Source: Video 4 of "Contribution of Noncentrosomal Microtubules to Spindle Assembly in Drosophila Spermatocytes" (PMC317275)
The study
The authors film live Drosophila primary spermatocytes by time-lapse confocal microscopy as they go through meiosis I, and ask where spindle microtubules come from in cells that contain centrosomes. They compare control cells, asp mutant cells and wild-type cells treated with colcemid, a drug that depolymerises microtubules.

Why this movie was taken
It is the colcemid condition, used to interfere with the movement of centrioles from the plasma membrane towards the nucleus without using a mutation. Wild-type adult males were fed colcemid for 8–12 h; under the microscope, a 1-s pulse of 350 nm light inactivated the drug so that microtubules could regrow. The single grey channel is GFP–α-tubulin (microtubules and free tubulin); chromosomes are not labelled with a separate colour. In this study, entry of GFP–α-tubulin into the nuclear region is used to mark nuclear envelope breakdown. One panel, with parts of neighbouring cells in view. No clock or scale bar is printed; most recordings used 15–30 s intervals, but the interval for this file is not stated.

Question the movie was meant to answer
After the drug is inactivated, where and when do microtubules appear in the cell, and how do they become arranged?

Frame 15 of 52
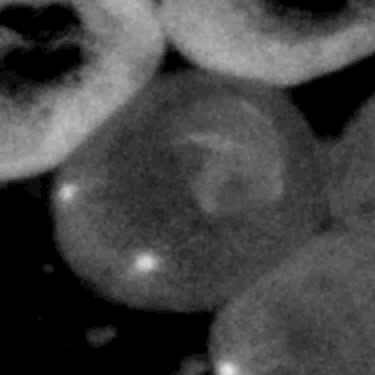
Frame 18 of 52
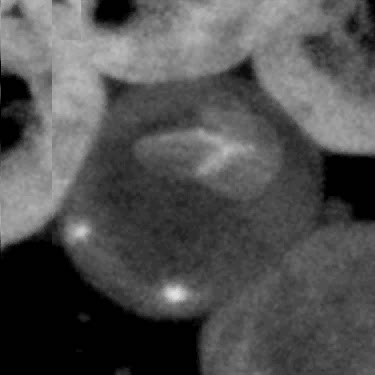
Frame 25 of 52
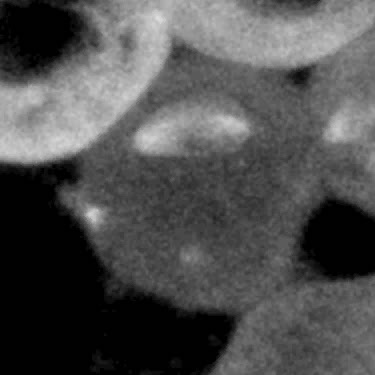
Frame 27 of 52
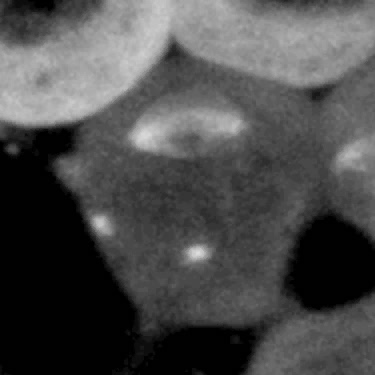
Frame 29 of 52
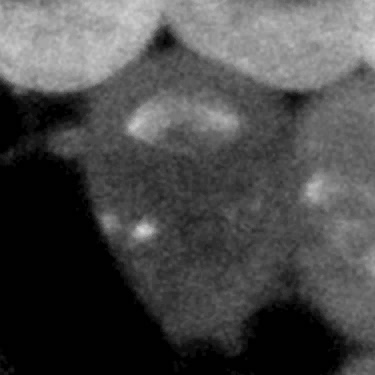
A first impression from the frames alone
A bipolar spindle forms and lasts without a centrosome at either pole, although two active centrosomes are present in the same cell. Frames: tubulin streaks appear inside the nuclear region at frame 15, bundle by frame 18 and form a two-ended spindle by frame 25 that is still present at frame 52. Both centrosomal foci stay near the cortex, with a wide zone lacking obvious fibres in between. Knowledge: centrosomes were long expected to dominate spindle assembly in centrosome-containing cells. Inference: a second, spatially separate microtubule source can build and maintain bipolarity even while competing centrosomes are active. Single-plane imaging does not exclude faint astral supply.

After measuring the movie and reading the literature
Spindle forms away from the cell's two centrosomes
In the one drug-released fly sperm-precursor cell filmed here, a two-ended spindle assembles in the nuclear area while both centrosomes sit well away from its ends, as the source paper itself reports for 22% of 32 such cells.

Where the spindle's first microtubules come from cannot be tested in this one-channel movie. What can be tested is geometry, and there the first reader is right: in 1 of 1 cell, a two-ended spindle forms in the nuclear region while both centrosomes sit elsewhere. It is the headline result of the source paper.

The nuclear region has no filaments in frames 12-14. Streaks appear at frame 15, bundle by 18 and become a lens by 21-22 that lasts to frame 52. From frame 24 it is 110-142 px long. In 13 of 13 measured frames both asters are off its ends, at 0.65-0.95 and 1.02-1.40 spindle lengths from left and right ends, and on one side of it.

Several measurements weaken the stronger reading. The search for fibres between asters and spindle is inconclusive: best rays at streak onset (1.13-1.14) fall within the range of asp fibres (1.13-1.24). Asters are sharper than spindle ends on average, but not in frames 25 and 30. A thin line crosses the cytoplasm in frames 23-24, 31 and 46. The asters are not always cortical in the image.

Of three other movies opened, asp repeats the geometry (1 cell), the control has asters at both poles (1 cell), and Video 8 cannot test assembly.

Matching Figure 2 by eye gives frame 13 = 0, 17 = 11 min, 18 = 15 min, 22 = 37 min, 49 = 43 min. The mature spindle is therefore followed for only about six minutes, despite filling half the file. Nuclear tubulin is already high in frame 1, so the delay after envelope breakdown cannot be checked here.

The best explanation is nucleation inside the nuclear compartment and sorting into an anastral spindle: about 90% for this cell, resting mostly on published evidence. The authors' 3D reconstructions place nucleation near envelope remnants in 10 of 10 cells, and in a later paper Augmin loss reduces nuclear but not centrosomal regrowth. That paper also found kinetochore nucleation. Unseen astral supply is the main rival, about 7%.

Even in the authors' hands this is a minority outcome, 22% of 32 colcemid cells and 28% of 43 asp cells. They call the colcemid asters notoriously small, so strong competition is not shown. The paper describes the cell in text, shows it in Figure 2 and draws the idea in Figure 7. The observation is real and nothing in it is new.

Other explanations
1. Faint astral fibres seed or feed the first nuclear streaks, unseen in this image. For: inconclusive ray test at frame 15, stray filament, unspecified optical section, and 78% of colcemid cells had other outcomes, including spindles connected to an aster. Against: streaks first seen well inside the nuclear region, corridor/flank means 0.93-0.97 later, authors' 3D data, Augmin result. About 7%. 
2. A centriole or extra microtubule centre at a spindle end out of focus. For: no centriole marker, overlapping sharpness values at frames 25 and 30. Against: two asters already accounted for; Figure 1D,G,J shows centrioles and asters at the membrane in treated cells. About 1%. 
3. Drug-resistant nuclear microtubule remnants regrow. For: residual colcemid and leftovers are hard to exclude. Against: no filament in the nuclear region in frames 1-14 (supplied sheets). Under 2%. 
4. Editing artefact. Patched borders and uneven intervals are real but do not touch the spindle. Under 1%.

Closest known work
Nearest: PMC317275 (opened), the source; same cell, same conclusion. Nothing is left as new. 
PMC314476 (opened by keyword): its synopsis; same claim. 
PMC4042853 (opened): Savoian and Glover 2014, same cell type, colcemid release by UV; acentrosomal spindles form, said to be neither inhibited nor stimulated by centrosomes. Differs by adding nucleoplasmic and kinetochore nucleation (foci at 80% of 58 kinetochores within 4 s) and a need for Augmin and gamma-tubulin. 
PMC9910410 (not opened; search abstract only): free asters and spindles in parthenogenetic Drosophila ananassae embryos; other cell type. 
Anastral spindles after centrosome ablation or loss, and in asterless spermatocytes, are known here only through citations in the source.

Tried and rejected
First segmentation leaked into bright neighbours; replaced by a bounded one with outlines checked by eye. The radial ray test did not separate visible asp fibres from this movie, so it is not evidence of absence. The flank-ratio test separates control but not asp, so it is not relied on for absence either. Dot sharpness overlaps in frames 25 and 30. One script failed on image shape and was rerun. Nuclear GFP as a clock for envelope breakdown was rejected: it is already high at frame 1. Apparent spindle shortening (142 to about 120 px) was not pursued because focus and framing change.

